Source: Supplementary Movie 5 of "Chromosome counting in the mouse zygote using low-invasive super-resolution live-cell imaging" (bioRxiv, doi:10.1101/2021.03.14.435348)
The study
The authors film living mouse (ICR) embryos made by in vitro fertilisation with a spinning-disk super-resolution microscope (SoRa). They want to count chromosomes without removing cells, and they test how embryos tolerate the imaging.

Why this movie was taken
It combines two labels in one embryo, starting from a fertilised egg. Left panel: bright field (BF). Right panel: merged fluorescence. Histone H2B-mCherry (grey), made from injected mRNA, marks chromatin. Minor satellite (magenta) is an injected dCas/guide RNA complex carrying the dye ATTO647N, targeted to a repeated DNA sequence in the centromere region. No drug treatment or mutation is described. The methods give z-stacks of 101 planes, 0.5 µm apart; whether the frames are projections or single planes is not stated. The printed clock runs from 00:00 to 11:30, read here as hours:minutes; over 24 frames this suggests about 30 min per frame. Scale bar 10 µm.

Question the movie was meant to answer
Can chromatin and the centromere repeat be followed together in a living embryo, and how do the two signals look and change over time?

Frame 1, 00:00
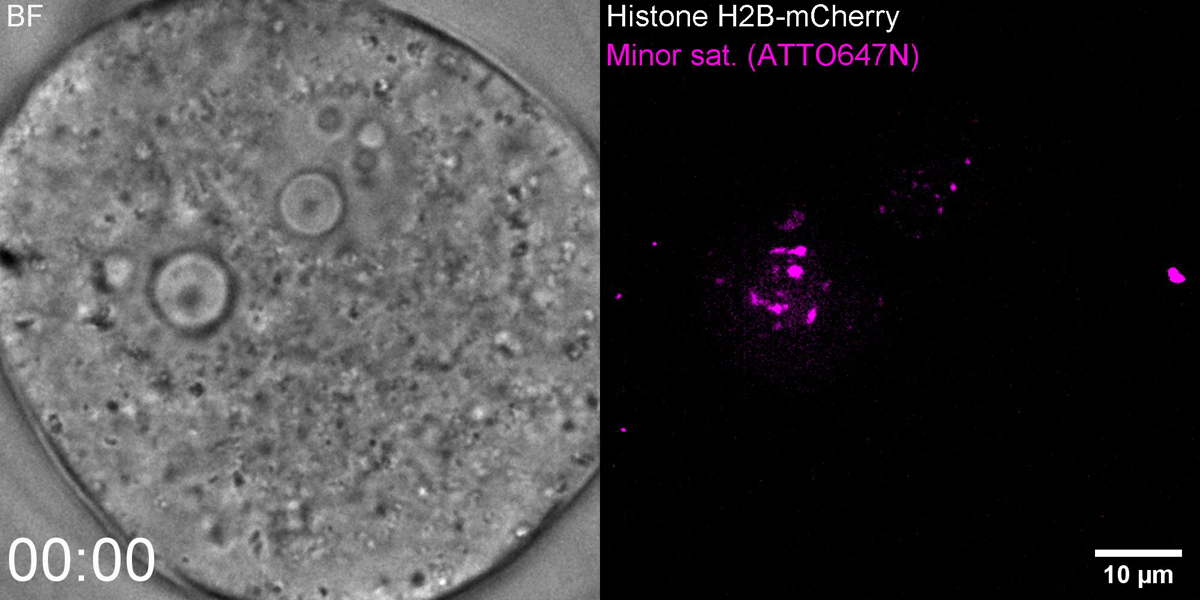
This is a one-cell mouse embryo that still keeps its two parental genomes in separate pronuclei. Before first mitosis each pronucleus normally replicates its DNA and moves inward; the envelopes then break down and the 40 chromosomes are sorted on a spindle. Mouse chromosomes are telocentric, and their minor satellite repeats, at one end, underlie the centromere where kinetochores form. The dCas complex should mark that repeat, while H2B-mCherry, once translated from injected mRNA, should mark chromatin as a whole. The experiment asks whether both can be followed together in a living embryo.

The zygote is in interphase. Smooth round nucleolus precursor bodies stand out from the granular cytoplasm, and the satellite label forms two groups in matching regions, fitting two pronuclei. In one, bright patches cluster around the largest body within a faint haze, probably unbound nuclear complex; in mouse zygotes, centromeric DNA is known to gather around these bodies. The other holds smaller, weaker spots, perhaps from unequal probe loading or chromatin accessibility; parental origin cannot be assigned. H2B-mCherry is essentially undetectable, most likely because little protein has been made yet. The isolated bright body near the cell edge could be probe aggregate or polar-body DNA.

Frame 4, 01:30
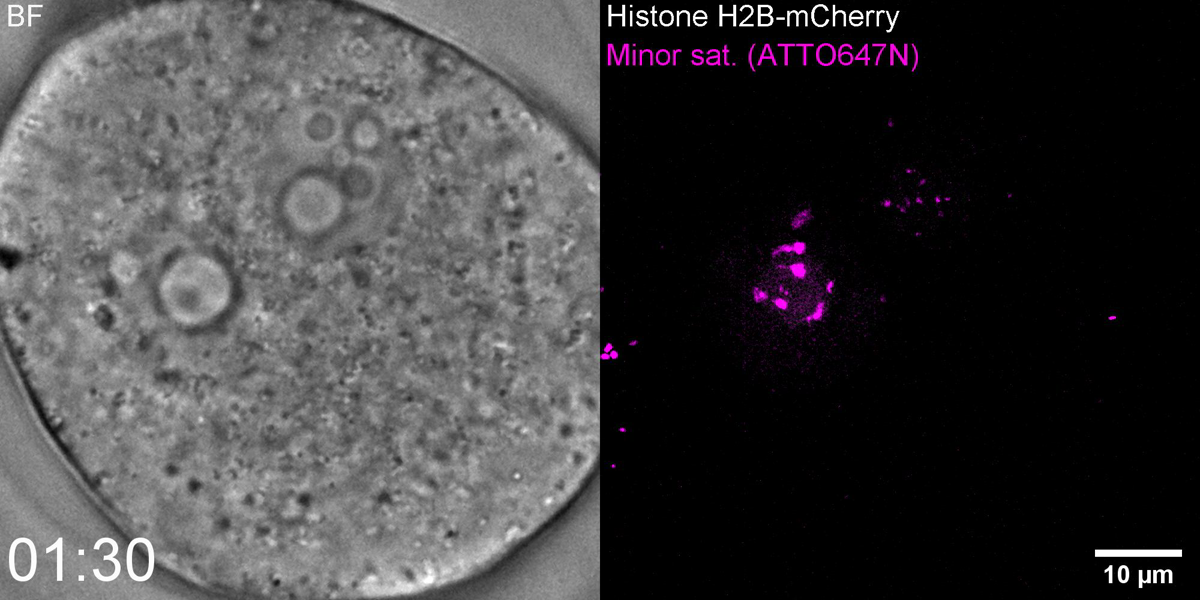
The zygote is still in interphase. Both pronuclei persist, and the distance between them has barely changed, so neither pronuclear convergence nor envelope breakdown is evident. In the strongly labelled pronucleus, the satellite patches keep nearly the same arrangement over 90 minutes and now outline the large nucleolus precursor body more clearly. Such stability fits probe bound to centromeric DNA held at the body's surface, where heterochromatin is known to gather; the sharper rim could reflect slight chromatin rearrangement, continued probe binding or a change in focal plane.

The other pronucleus keeps small, scattered spots, so its weak labelling has not caught up. Its precursor bodies look slightly rearranged, probably by pronuclear rotation or a shift in focus. H2B-mCherry still marks no chromatin, but a very faint signal has begun to rise inside the largest body while the satellite haze there stays level, so the first translated histone may be collecting in it.

The isolated bright body did not stay put: similar specks appear at widely different places in successive frames, making mobile probe aggregates likelier than the polar-body DNA suggested earlier.

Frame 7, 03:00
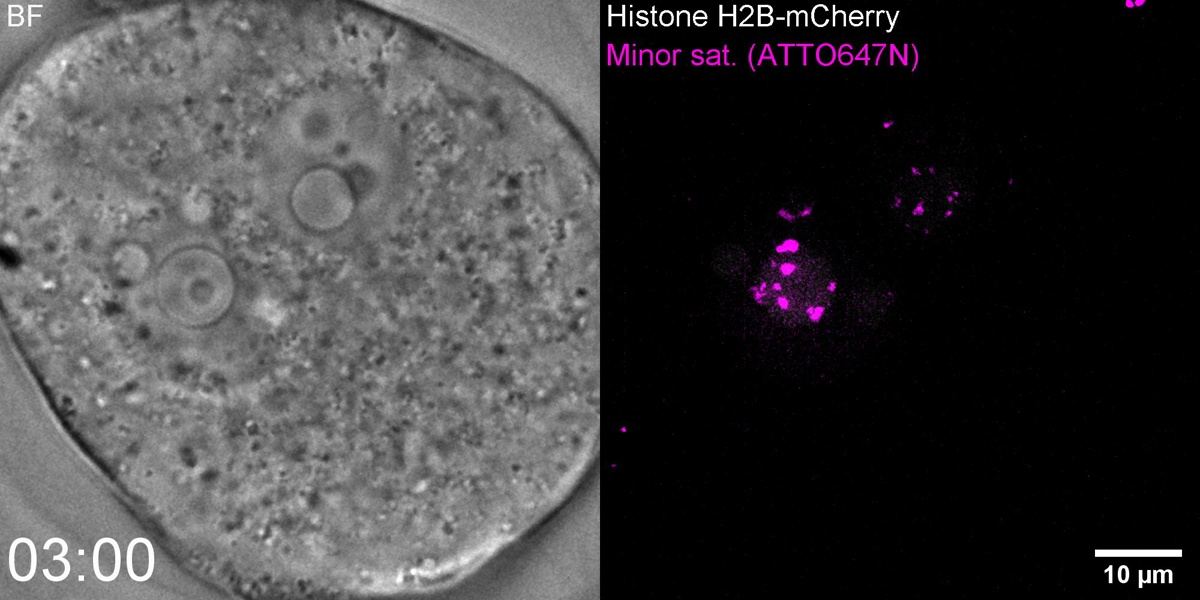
The zygote remains in interphase, with both pronuclei intact and their largest nucleolus precursor bodies no closer together. The main satellite clusters in the strongly labelled pronucleus keep their places, although smaller patches shift slightly. This fits centromeric DNA that stays anchored to the precursor bodies.

H2B-mCherry is now detectable, but in the precursor bodies rather than in chromatin. Faint discs fill the largest body and the smaller ones beside it, and their H2B signal has risen several-fold since 00:00, as expected if newly translated histone enters the nucleus and collects there. Overexpressed H2B is likewise held in nucleoli of other cells (PMC6165600). The largest body also holds a satellite-channel haze that has not grown, so some dCas complex probably sits in it unbound; dCas9 reporters also accumulate in nucleoli of other cells (PMC10831063).

The weak spots are less scattered than I described, because many surround the largest body of their own pronucleus. Both genomes thus appear to share this centromere arrangement, despite unequal labelling.

The largest labelled body contains a round inner cavity, probably a vacuole, which is known in these bodies; its clearer outline may reflect focus.

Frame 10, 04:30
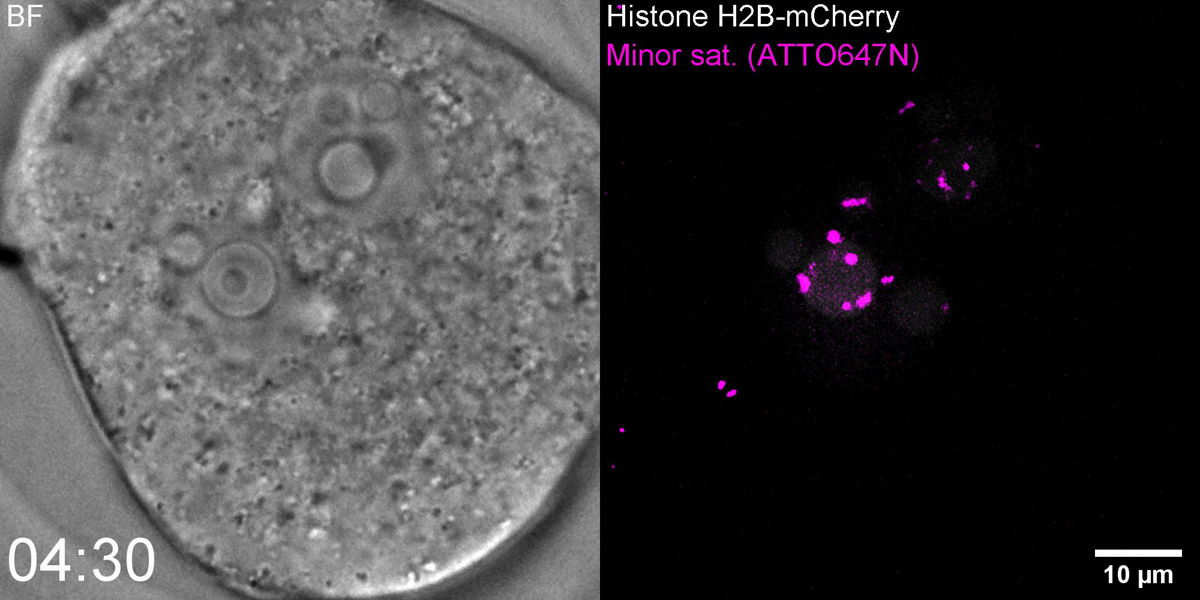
The zygote remains in interphase, and its pronuclei have not converged: their largest precursor bodies keep the same separation while the pair tilts slightly and shifts along with the nearby cell edge.

H2B-mCherry keeps building up in the precursor bodies of both pronuclei; in the smaller bodies beside the large one it has nearly doubled over these 90 minutes. The nucleoplasm around them is only slightly brighter and shows no chromatin pattern. New histone not yet in nucleosomes probably collects in the bodies, though autofluorescence remains possible. The satellite-channel haze in the largest body is meanwhile weakening, so the two signals there behave independently and most of the disc is not dCas complex.

In the strongly labelled pronucleus, the satellite patches look rounder and more confined to the body's rim. Their number stays within its earlier range, so centromeres coalescing is not established; rotation could overlap patches.

A bright pair of specks has appeared within the cell's outline, fitting mobile aggregates in the cytoplasm or around the egg, while two fixed specks lie outside the cell.

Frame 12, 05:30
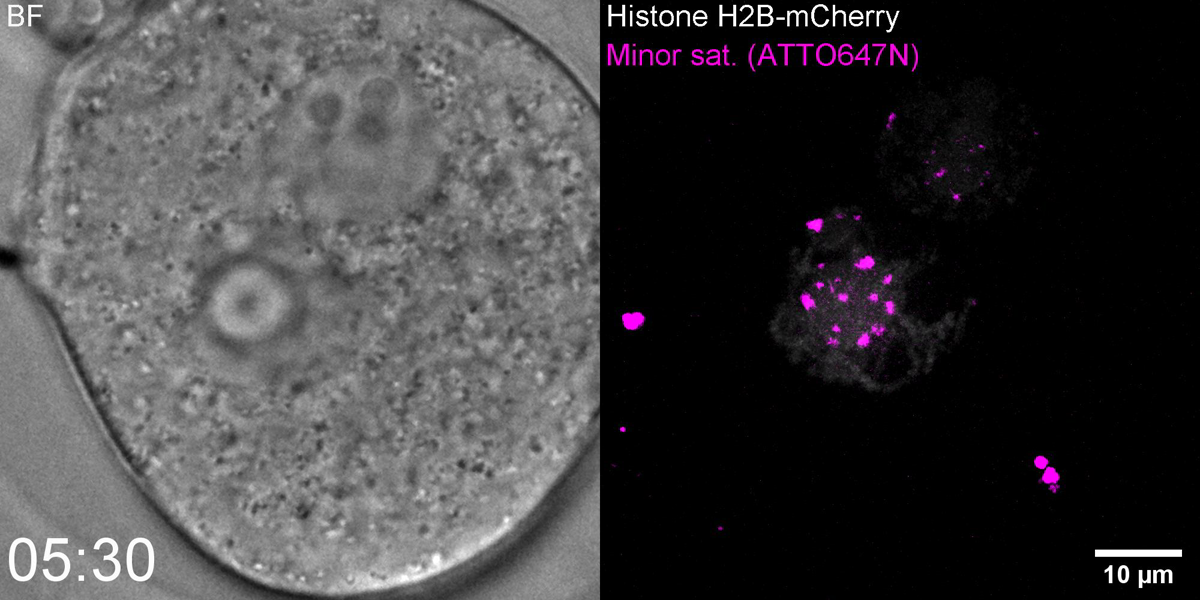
The zygote's chromatin has become visible as a whole. At 05:00 H2B-mCherry still lay mainly as smooth discs in the precursor bodies, with only a faint grainy signal around them; by 05:30 a ragged network of strands surrounds the large body in the strongly labelled pronucleus, with a fainter version in the other. New histone is therefore now entering chromatin, which weakens the autofluorescence alternative. The bodies have not emptied in general: the largest is, if anything, brighter, although overlying strands could add to it. Only the place of one neighbouring disc has become a dark gap edged by strands, with a satellite spot still at its far side; that body may have lost its histone or been displaced.

Why both pronuclei switch together is unclear. Early prophase condensation is plausible, since it would thicken chromatin into strands, but histone incorporation alone could also reveal them. The genomes remain apart, with no spindle evident.

The satellite signal now forms more than a dozen foci across the large body, about twice the number at 04:30, so centromere clusters may be separating, although rotation or focus could contribute.

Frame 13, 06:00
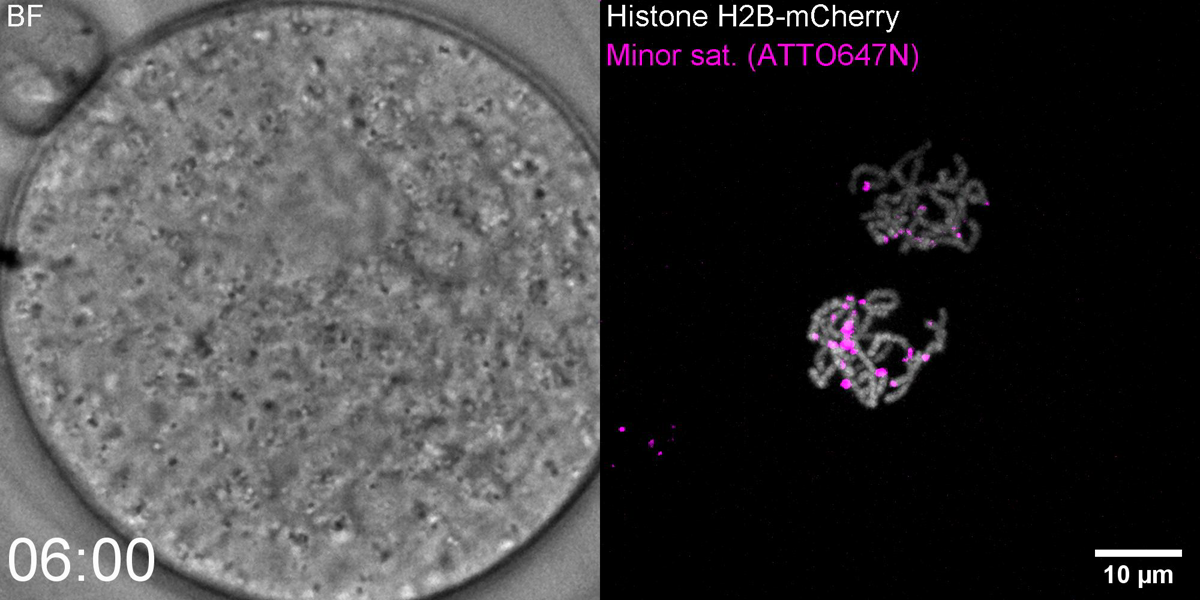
The zygote has entered mitosis: within 30 minutes the ragged chromatin of both pronuclei has condensed into distinct, looping chromosomes. This supports early prophase as the explanation at 05:30. The nucleolus precursor bodies and pronuclear outlines have disappeared in bright field, and the haze inside the largest body has gone, so the bodies have probably disassembled and the envelopes broken down. The egg has also become rounder, fitting the cortical stiffening known at mitotic entry.

The parental genomes have each drawn into a smaller territory and moved slightly closer, but remain unmixed. In mouse zygotes, separate spindles are known to assemble around each genome first; microtubules are unlabelled here.

Satellite foci now sit on chromosomes, many at thread ends, as expected for telocentric centromeres. Several still cluster in the brighter group, perhaps a remnant of their shared anchorage. The other genome is dimmer in H2B too, so greater imaging depth may contribute to its weak satellite signal.

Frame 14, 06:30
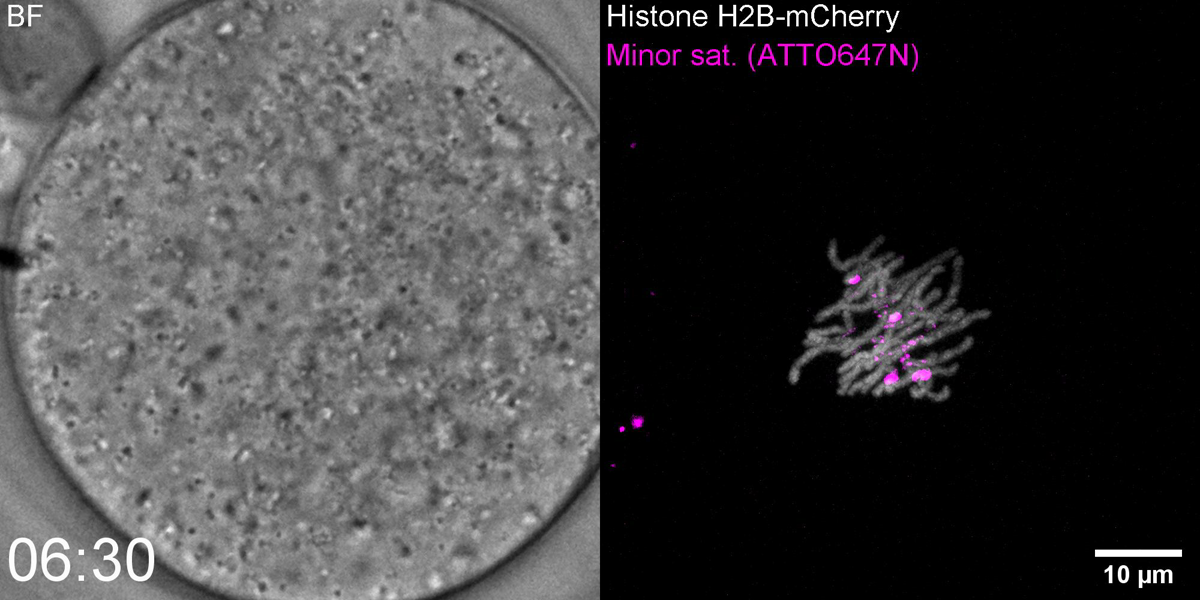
The two parental genomes have come together on what looks like a single bipolar spindle, and the zygote is in late prometaphase or metaphase. The two separate groups of looping threads from 06:00 now form one array of straighter, roughly parallel chromosomes. Many satellite foci lie in a central band, with arms extending outward on both sides. This fits telocentric chromosomes whose kinetochores are held near the equator while their arms lie along the spindle axis. It argues against anaphase, when centromeres would lead toward the poles and arms trail.

The gap closed mainly because the dimmer genome moved inward, probably with its microtubules. The genomes may still occupy opposite halves of the plate, as known in mouse zygotes, but H2B brightness no longer separates them clearly.

Satellite signal is now a few large patches and many tiny foci. Large patches may be overlapping centromeres or retained probe clumps; small foci suggest individual centromeres, some possibly sister pairs, with uneven probe retention.

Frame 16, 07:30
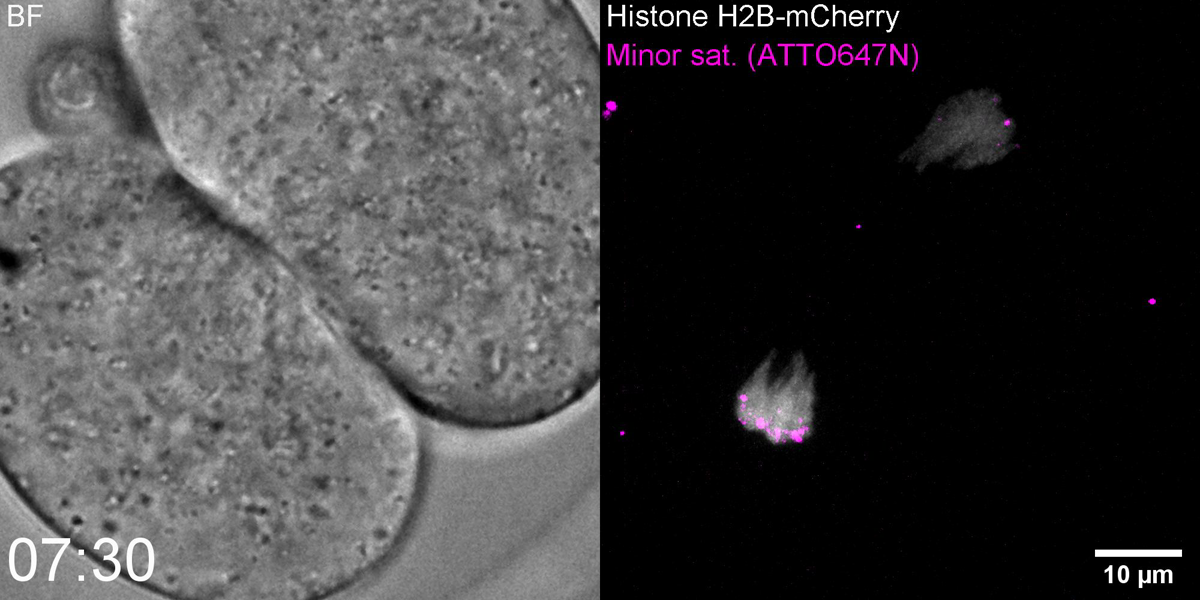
The zygote has completed chromosome segregation and become a two-cell embryo. By 07:00 the satellite foci had drawn into a narrow line with arms on both sides, a metaphase plate that supports the prometaphase reading at 06:30. Anaphase then fell within the next 30 minutes, between frames. By 07:30 two chromatin masses lie nearly 40 µm apart along the former spindle axis, one per blastomere, with a deep cleavage furrow between them. Whether the cells have fully separated cannot be judged.

Satellite foci line the outward edge of each mass while ragged arms trail toward the sister cell. Telocentric chromosomes would look like this after being pulled by their kinetochores. The chromosomes have packed too tightly to resolve singly, fitting late anaphase or telophase. No H2B-labelled chromatin is visible left between the masses; the speck there is probably an aggregate.

One daughter shows fewer foci. Sisters carry the same repeats and its H2B is dimmer too, so imaging depth is likelier than missing centromeres, though unequal probe inheritance is possible.

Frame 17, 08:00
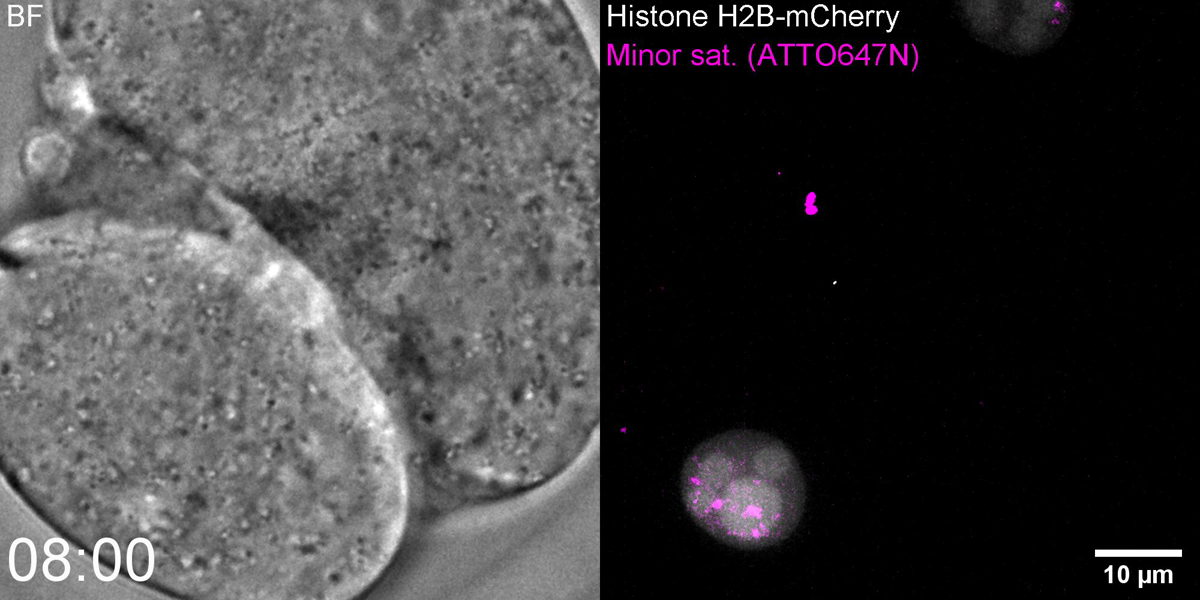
Both blastomeres have left mitosis and rebuilt interphase nuclei within 30 minutes. In the fully visible cell, the compact, ragged chromatin has become a smooth, round nucleus about 14 µm wide with dimmer H2B-mCherry, as expected if chromatin decondensed inside a new envelope and the nucleus swelled through import. The sister nucleus, partly out of view, is also rounded. The two have moved much farther apart, probably through late spindle elongation and cytoplasmic movement, although embryo rotation may contribute.

Nucleolus precursor bodies have probably re-formed: H2B-mCherry again fills several smooth discs, as it did at 04:30. This supports histone collecting there when free of chromatin, rather than only before the first division.

The larger satellite patches survived division and remain biased toward the half facing away from the sister, a likely imprint of anaphase (Rabl orientation). Several now lie on or around the discs, so centromeres may already be regrouping there. Fine satellite grains across the nucleus could be re-imported unbound probe.

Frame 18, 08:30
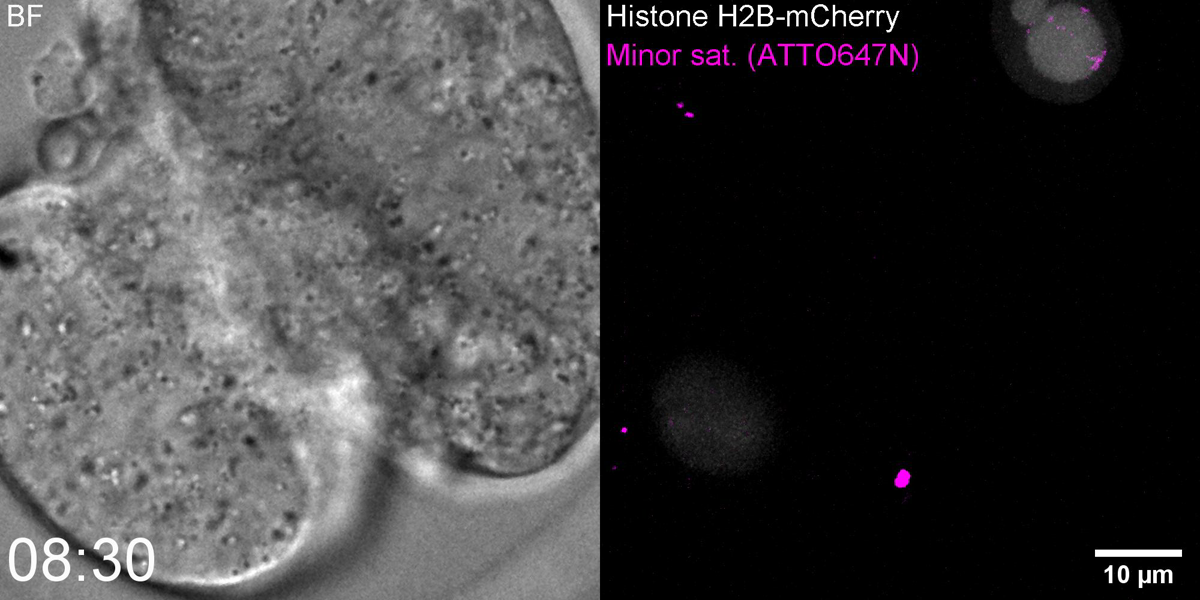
The two-cell embryo remains in interphase, and the main change is probably that it has rolled, so the blastomeres' outlines and the cleft between them have shifted and the sister nuclei have traded visibility. The nucleus that was bright at 08:00 keeps its width of about 14 µm but is now a faint, soft-edged disc almost without satellite signal. Loss of focus or greater depth explains this better than probe release or chromatin loss, because H2B-mCherry fades with it while the sister becomes clearer. That reversal also supports imaging depth as the cause of the sisters' unequal brightness at 07:30.

The sister nucleus, similar in size, holds one H2B-filled disc about 9 µm across, some five times brighter than its surroundings, with a smaller one beside it. Its satellite foci sit mostly along the large disc's rim, with the biggest cluster on one side. This strengthens the idea that centromeres regroup around re-formed precursor bodies. The visible part of this nucleus showed at least three smaller discs at 08:00, so fusion of precursor bodies, known in mouse zygotes (PMC6101414), may have made the large one; it could also have lain out of view.

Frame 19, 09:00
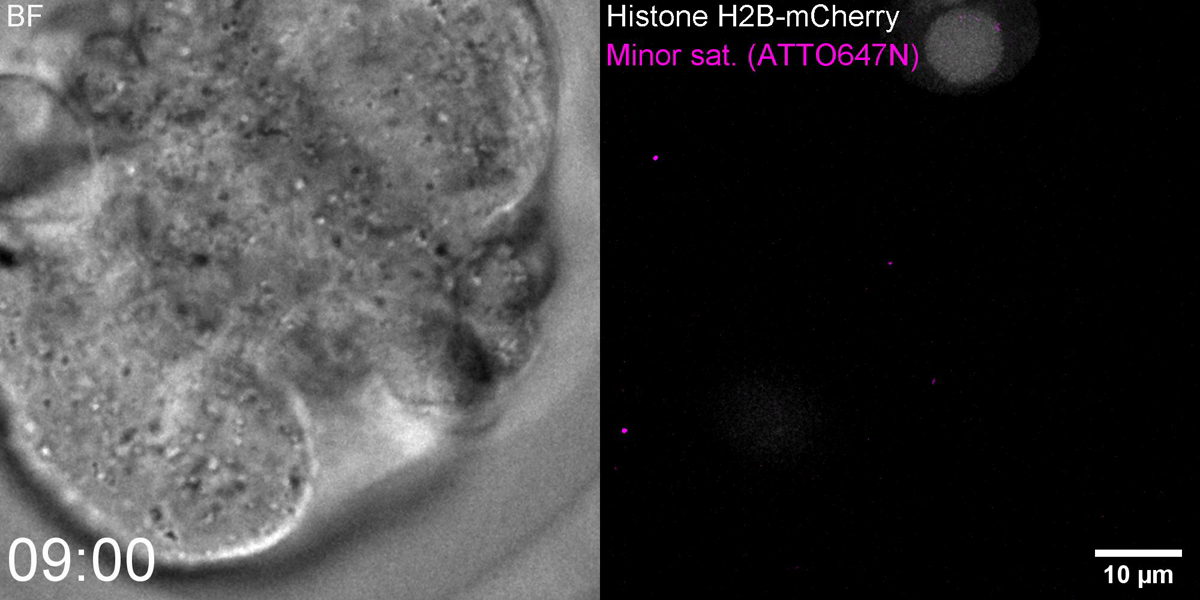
The two-cell embryo remains in interphase and is still rolling. Its two nuclei have moved about 12 and 7 µm in roughly opposite directions while a speck outside the cell stayed put, so the whole embryo has probably turned rather than the field drifting. In projection the nuclei are also closer, at roughly 50 instead of 59 µm, from the tilt or because they are returning toward their cells' centres. The turn has changed which part of the cleft is seen: a small rounded body, possibly a polar body, now sits at the edge between the blastomeres.

The better-seen nucleus keeps its large H2B-filled disc at about 9 µm, so the precursor body is stable, although the disc now stands out slightly less from the chromatin around it. Its rim has lost nearly all satellite foci, leaving one small cluster and a few faint points. Because those foci were concentrated on one side, rotation could have carried them out of the imaged depth, although probe loss or bleaching cannot be excluded. The sister nucleus has faded further in H2B-mCherry, again fitting greater depth or defocus. Centromere regrouping therefore cannot be followed over this interval.

